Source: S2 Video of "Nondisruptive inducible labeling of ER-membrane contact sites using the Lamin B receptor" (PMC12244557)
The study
The authors work with human HCT116 cells and use rapamycin, which joins FKBP-tagged to FRB-tagged proteins, to bring a protein of the endoplasmic reticulum (ER) to an FRB-tagged anchor on another membrane, such as the plasma membrane. They ask whether this can be used to label ER contact sites on demand.

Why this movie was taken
It is a control for the plasma membrane experiments. Live HCT116 cells express LBR-FKBP-GFP (Lamin B receptor, a protein of the ER and inner nuclear envelope; left panel, green in the merge) and mCherry-Sec61β (an ER marker; middle panel, red in the merge). The right panel is the merge. No FRB anchor is expressed. Rapamycin (200 nM) is added between the first and second frame. There are 10 frames; the printed clock (mm:ss) runs from 00:00 to 13:00. The interval between frames is not stated. Scale bar 10 µm.

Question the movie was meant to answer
When rapamycin is added to cells without an anchor, what happens, if anything, to the distribution of LBR-FKBP-GFP and to the appearance of the ER?

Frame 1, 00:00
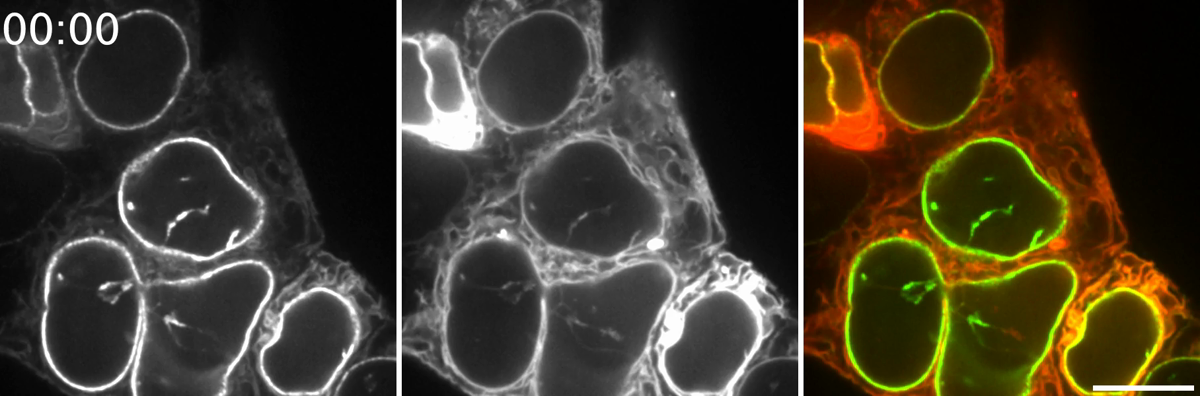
The ER is one continuous membrane: its cytoplasmic sheets and tubules join the outer nuclear membrane, which meets the inner one at the nuclear pores. Sec61β, a translocon subunit, marks this whole system. From other work, LBR is inserted in the ER, diffuses past the pores and is held at the inner membrane by lamin B and chromatin, leaving a smaller mobile pool in the ER. In the full experiment, rapamycin would link the FKBP on that ER pool to an FRB anchor wherever the ER lies close enough. Here no anchor is expressed, so the test is whether rapamycin alone moves LBR or disturbs the ER; endogenous mTOR, which has an FRB domain, is the only obvious partner.

Before the drug, these interphase cells show the expected partition. LBR-FKBP-GFP is concentrated in nuclear rims and only faint in the cytoplasmic network, where mCherry-Sec61β is strong. Bright LBR strands inside several nuclei, some joined to the rim and weakly Sec61β-positive, are probably infoldings of the nuclear envelope. Expression varies between cells, and two have dense, Sec61β-rich ER beside the nucleus, perhaps from high expression. The peripheral ER has no obvious LBR clusters along cell edges, which is the baseline to compare against.

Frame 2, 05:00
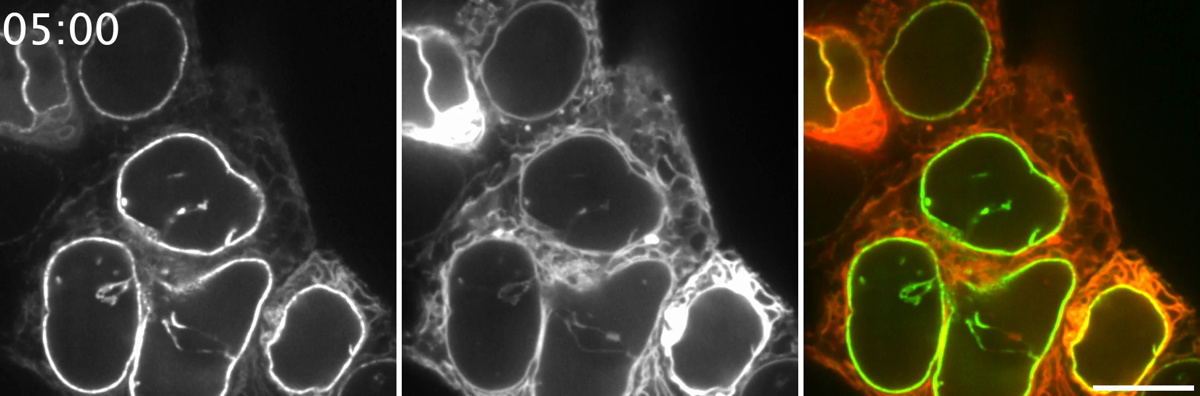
Rapamycin leaves LBR-FKBP-GFP where it was: by 05:00 the protein still lines the nuclear rims and remains faint in the cytoplasmic ER, with no patches along cell edges. This is not yet a strong test. In the companion movie of a cell with a plasma membrane FRB anchor, printed with the same clock, LBR also shows no edge spots at 05:00. Binding to endogenous mTOR, if it occurs, does not visibly concentrate LBR.

The ER also keeps its form. Sec61β still marks a connected network, and its tubules and polygonal gaps have rearranged beside the central nucleus, as expected of an ER that is constantly remodelled by motors, microtubules and membrane fusion. Within the upper-left cell's dense ER, LBR outlines a closed oval profile that the very bright Sec61β hides.

Two nuclei have begun to change outline: the central one has a notch facing the free edge, and the top of the lower one dips under more ER. The infoldings look different too, and the diffuse LBR patches have shifted. The central nucleus's section area is unchanged within about 1%, so it has probably not shrunk; reshaping, tilting or a focus change explains this better than LBR relocation.

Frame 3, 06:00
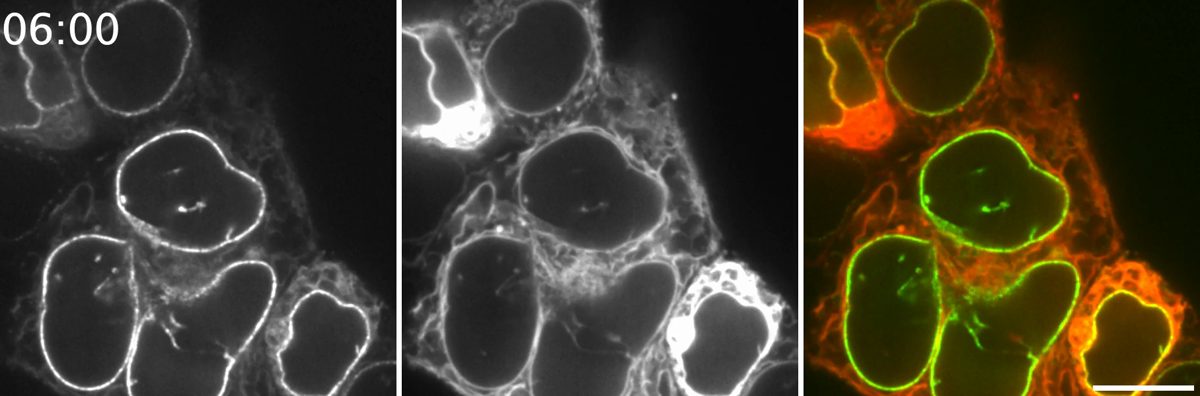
Several nuclei are now indented at once. The lower nucleus has a deep hollow filled with fine Sec61β mesh, the upper nucleus a concavity with ER lying in it, and the lower-right nucleus a new notch, while the central nucleus keeps its own. Forces from cytoskeleton or neighbouring cells, or a different level through tilted nuclei, could each do this. Several infoldings have faded or changed as well, so part of the change is probably the section moving. The Sec61β-bright body beside the central nucleus's lower-right rim, present before the drug, has gone from view.

The ER pool of LBR stays mixed through the network, with no new patches at cell edges; a looped ER profile left of the central nucleus carries faint LBR along with Sec61β. Rapamycin went in at an unstated moment between 00:00 and 05:00, and the companion cell with an anchor also shows no edge spots at 06:00, so the absence is still weak evidence.

The peripheral ER keeps remodelling: the polygons beside the central nucleus have given way to larger, less regular gaps. The nuclear rims look thinner and more beaded, partly because they no longer saturate the display. In HeLa cells, LBR forms closely spaced microdomains 300–600 nm long (PMC5261809), a likelier cause than single pores.

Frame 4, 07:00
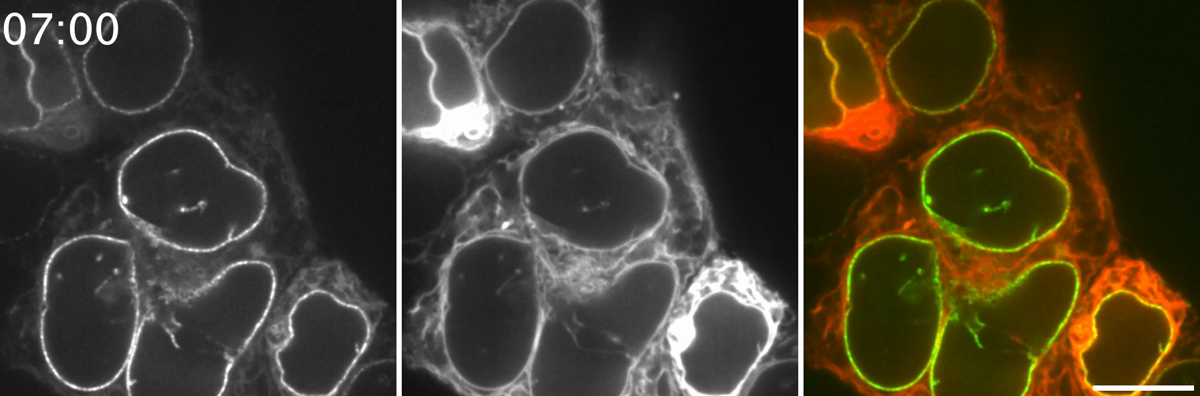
Rapamycin has now been present for at least two minutes, and LBR-FKBP-GFP is still divided as before: strong at the nuclear rims, faint through the cytoplasmic ER, and with no patches at cell edges. The comparison now begins to count, because in the companion movie of a cell with a plasma membrane FRB anchor the first LBR spots appear along the cell boundary at 07:00 on the same printed clock.

The nuclear envelope and peripheral ER differ in how fast they change. Envelope infoldings in the central and lower nuclei keep nearly the same shape and position over this minute, as expected of membrane held by lamina and chromatin, and the nuclear indentations also persist. The cytoplasmic ER rearranges meanwhile: the looped profile left of the central nucleus has become more branched, and the large openings in the lower-right cell's dense ER are less distinct. In the upper-left cell's dense ER, the closed profile outlined by LBR since 05:00 is now a clear ring in Sec61β too, as that marker becomes dim enough to resolve. It is probably membrane wrapping around an organelle or a rearranged ER sheet. As LBR is not selectively enriched there, it does not look like recruitment.

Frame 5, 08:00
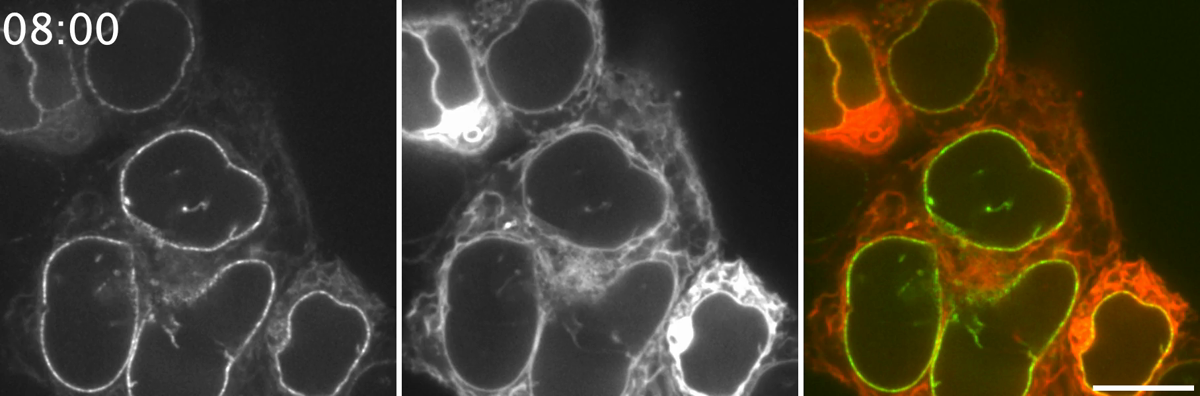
Three minutes or more into rapamycin, LBR still shows no sign of being captured: LBR-FKBP-GFP keeps to the nuclear rims and infoldings, and its faint cytoplasmic pool follows the ER without gathering at cell edges. In the companion cell with an anchor, LBR already marks much of the cell boundary in spots by 08:00, so the lack of an anchor is the likely reason for the difference.

The branched and hooked infoldings of the central and lower nuclei hold their shapes, consistent with lamina and chromatin restraining the envelope. The peripheral ER continues to remodel. Left of the central nucleus, the branched Sec61β profile has become a more rounded loop, and the network to the right of that nucleus has shifted, probably through tubule sliding and fusion. The ring in the upper-left cell's dense ER persists, which slightly favours membrane around an organelle over a passing sheet rearrangement.

Where the envelope slopes through the section, below the central nucleus and along the top of the lower one, LBR looks granular. Together with beads roughly 1 µm apart along the rims, this fits LBR lying in uneven patches, like the microdomains described in HeLa cells, which were distinct from pore staining (PMC5261809).

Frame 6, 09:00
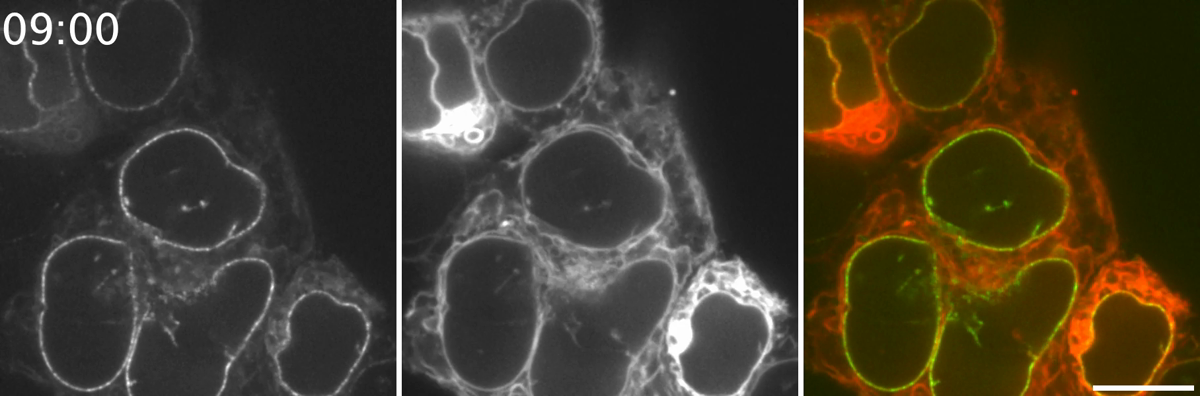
The ER keeps rearranging while LBR stays where it was, now at least four minutes into rapamycin. LBR-FKBP-GFP still lines the nuclear rims and is faint along the cytoplasmic ER, with no clusters at cell edges, so there is still no sign of rapamycin-driven capture without the anchor.

Sec61β-marked membranes left of the central nucleus have changed from a rounded loop to a slightly taller one with strands inside, and the gaps in the lower-right cell's dense ER have been redrawn. Tubule sliding and fusion probably account for both. The ring in the upper-left cell persists, with a less complete ring now clearer beside it, more consistent with ER wrapped around organelles.

The central nucleus's infolding stays in place as two bright ends joined by a thin strand, its hook less clear than before, and granular LBR still lines the top of the lower nucleus. A small shift in focus would explain the lost hook. A knob of LBR has also become brighter on the central nucleus's lower-left rim, probably an envelope fold or a granule against it.

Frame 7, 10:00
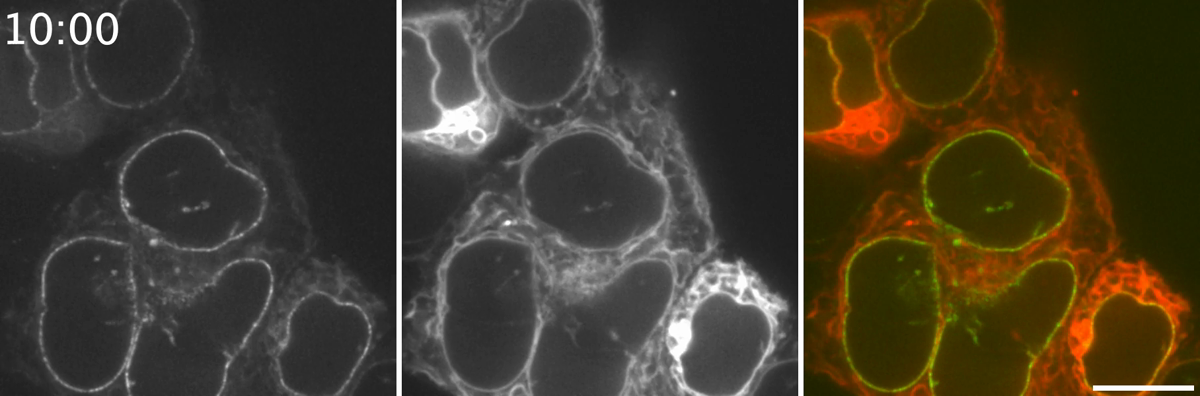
The ER along the free edge of the central cell is being remodelled with no sign that LBR is drawn to it, at least five minutes into rapamycin. Over this minute a broad Sec61β-marked band beside that edge has opened into finer strands with gaps between them, probably a small sheet or tubule bundle loosening as tubules slide and fuse. This is ER lying close to the plasma membrane, where an anchor would be expected to capture LBR, yet LBR-FKBP-GFP stays faint there and strong at the nuclear rims.

The lower-right cell's dense ER has also redrawn its openings but remains a connected network, and the upper-left cell's ring persists.

One compact LBR spot now stands out just outside the central nucleus's lower-left rim, where a knob on the rim was visible at 09:00. It lies away from the cell edge and has no matching rise in Sec61β, so a granule or aggregate near the envelope is likelier than local ER or rapamycin-driven clustering.

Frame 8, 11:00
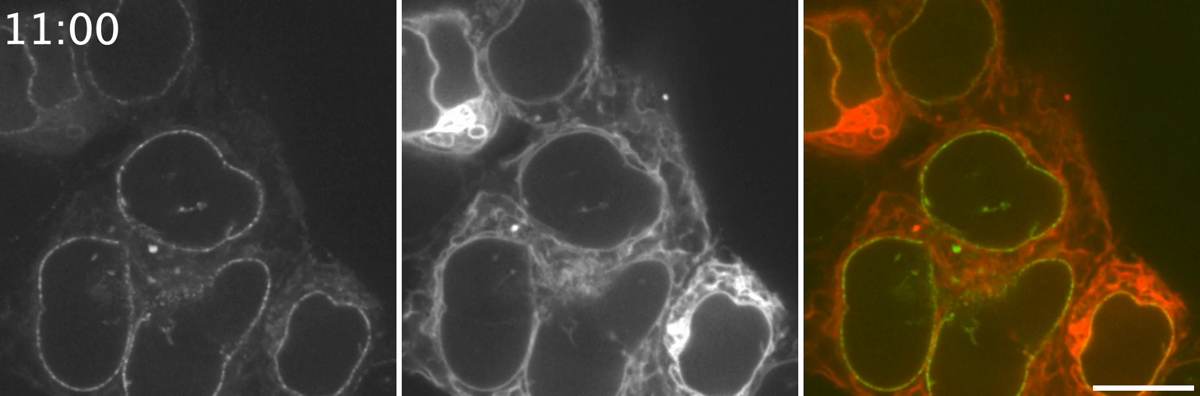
The ER at the free edge keeps being redrawn while LBR stays unrecruited, now at least six minutes into rapamycin. Along the central cell's edge, Sec61β-marked membrane has thinned toward its lower tip to a fine strand with wider gaps behind it. In the lower-right cell, the dense ER openings have changed shape, and a thin arc now stands out beyond the dense ER, probably a tubule extended along a microtubule or newly brought into focus. LBR-FKBP-GFP gathers at neither edge and still lines the nuclear rims.

The compact LBR spot below the central nucleus is brighter even as the rims fade, and a smaller one lies beneath it. The main spot has little matching Sec61β, which argues against local ER and makes an LBR aggregate or autofluorescent granule likelier. The Sec61β-bright, LBR-poor spot above the lower-left nucleus, present since before the drug, may be a lysosome: mCherry is known for persistent fluorescence there (PMC3931630). None of these resembles capture at the plasma membrane.

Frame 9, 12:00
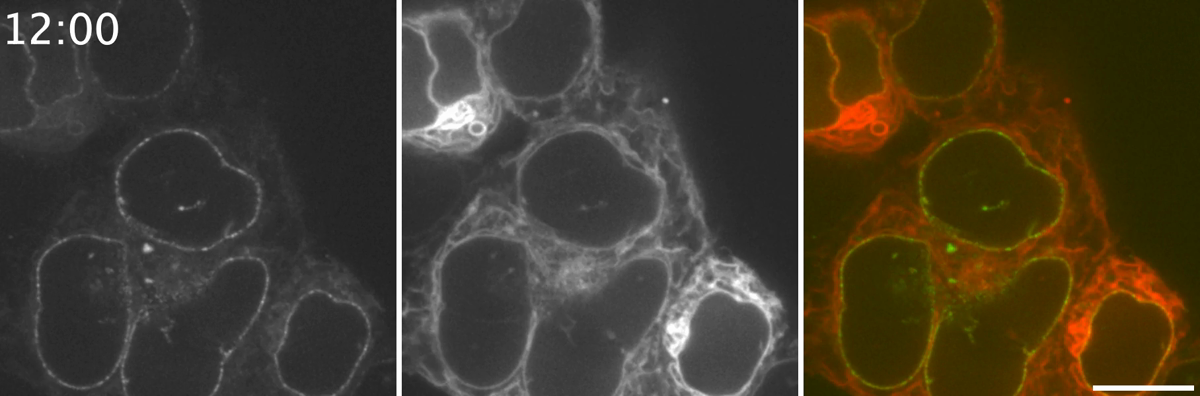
The ER is still being remodelled while LBR stays uncaptured, at least seven minutes into rapamycin. LBR-FKBP-GFP lines the nuclear rims, remains faint in the network and forms no patches at cell edges. Above the lower-left nucleus, the irregular Sec61β mesh has become arched strands following the nuclear envelope, probably through tubules sliding and fusing.

In the upper-left cell, the closed ring persists, but the incomplete loop beside it has given way to layered strands. That loop was therefore probably a passing arrangement of ER, so my 09:00 suggestion of membrane around an organelle now suits only the closed ring.

The Sec61β-bright spot above the lower-left nucleus has become dim and blurred, as a mobile lysosome leaving the focal plane might. The LBR spot below the central nucleus has shifted slightly and become irregular, which suggests a small cluster of granules or an aggregate, and the smaller spot beneath it remains. Both lie away from the cell edge, unlike recruitment to the plasma membrane.

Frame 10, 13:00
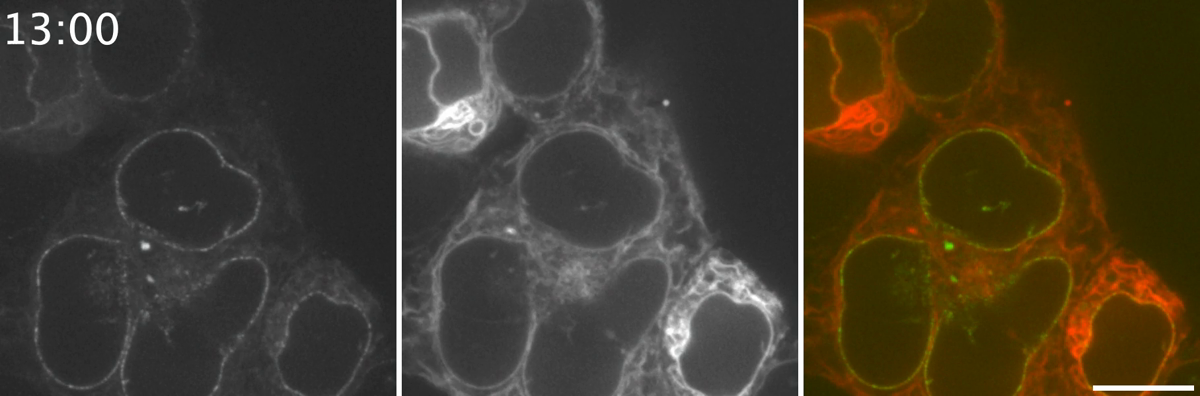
The final frame, at least eight minutes into rapamycin, still shows LBR-FKBP-GFP at the nuclear rims and faint in the ER, with no build-up at cell edges. Rapamycin alone therefore causes no visible capture of LBR or collapse of the ER here. One section could miss weak recruitment, and nothing in this movie shows that the drug was active. The companion movie, however, with an anchor and the same rapamycin dose, shows spots along the cell boundary by this time.

The ER keeps remodelling: a short Sec61β strand behind the lower part of the central cell's free edge has turned and stands out more, the strand along that edge remains thin, and the small arc beyond the lower-right cell's dense ER has become indistinct. The upper-left ring persists.

The LBR spot below the central nucleus is compact again, with the smaller one still beneath it. The Sec61β-bright spot above the lower-left nucleus is sharp again, perhaps the same lysosome returning to focus. Another Sec61β-bright, LBR-poor spot lies at the upper free edge, but it was there before the drug and its LBR signal has not risen relative to Sec61β, so it is not capture.

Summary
The ER is one membrane system joined to the nuclear envelope. LBR moves within it and, from other work, is held at the inner nuclear membrane by lamin and chromatin, leaving a small mobile ER pool. At 00:00, before rapamycin, LBR-FKBP-GFP lined the nuclear rims and infoldings and was faint in the Sec61β-marked ER. From 05:00 to 13:00 it kept this partition and never gathered at cell edges.

The peripheral ER remodelled throughout, probably by tubule sliding and fusion. Loops beside the central nucleus were redrawn between 06:00 and 09:00, and a band at its cell's free edge opened into strands at 10:00. A ring within the upper-left cell's dense ER persisted, outlined by LBR from 05:00 and clear in Sec61β from 07:00. Between 00:00 and 06:00 the central, lower, upper and lower-right nuclei became indented, through reshaping or a changed section; afterwards the indentations and infoldings stayed nearly fixed. Compact LBR spots below the central nucleus became clear from 10:00–11:00. Both markers dimmed, LBR more, and rims, nucleoplasm and ER all lost GFP. The dimmest well-exposed rim lost little across the five-minute gap and much more over the following one-minute frames, as bleaching with each exposure would do. No compartment gained what the rims lost.

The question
Without an anchor, rapamycin produced no visible redistribution of LBR-FKBP-GFP to the plasma membrane, and the ER stayed a connected, remodelling network. The companion movie of a cell with a plasma membrane anchor, with the same dose and printed clock, is the key comparison. There LBR is unchanged at 05:00 and 06:00, first spots appear at the boundary at 07:00, and the boundary is densely spotted from 08:00–09:00. Here, the edge ER at 07:00–13:00 shows no such spots. The few late LBR spots lie away from cell edges, and the one Sec61β-bright spot at the free edge predates the drug.

The movie answers clearly for strong recruitment or gross ER disruption, but only partly for subtle effects. GFP dimming and the single optical section could hide weak clustering, especially late, and the companion cell appears to carry more LBR in its ER. Exposure lasted at least eight minutes by 13:00, but there is only one pre-drug frame and no vehicle control, and drug activity is shown only in the companion movie.

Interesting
1. Compact LBR spots with little matching Sec61β lie below the central nucleus: the larger grows out of a knob on the rim at 09:00 and is clear from 10:00, and a smaller one beneath it is clear by 11:00. They could be LBR aggregates, lysosomal material or autofluorescent granules that bleach less than GFP. That they are real objects is fairly certain; their identity is not. Test with lysosome markers, untransfected cells and a vehicle control.

2. A closed ring, carrying both markers, persists in the upper-left cell's dense ER from 05:00 while nearby membranes change; very bright Sec61β hid it early. It could be ER wrapped around an organelle, or stacked membrane caused by high expression. My confidence is low to moderate. Test with mitochondrial, endosomal and lipid-droplet markers, electron microscopy and lower expression.

3. By 06:00 four nuclei are indented, the lower one most deeply with ER filling the hollow, although the central nucleus keeps its section area within about 1%. Neighbouring cells or cytoskeletal forces may indent the envelope, adding the drug may disturb the cells, or the focal plane may have changed; I cannot separate these. In the companion movie one nucleus also deforms early while the large one stays round. Test with z-stacks, lamin labelling, vehicle addition and actin or microtubule inhibitors.

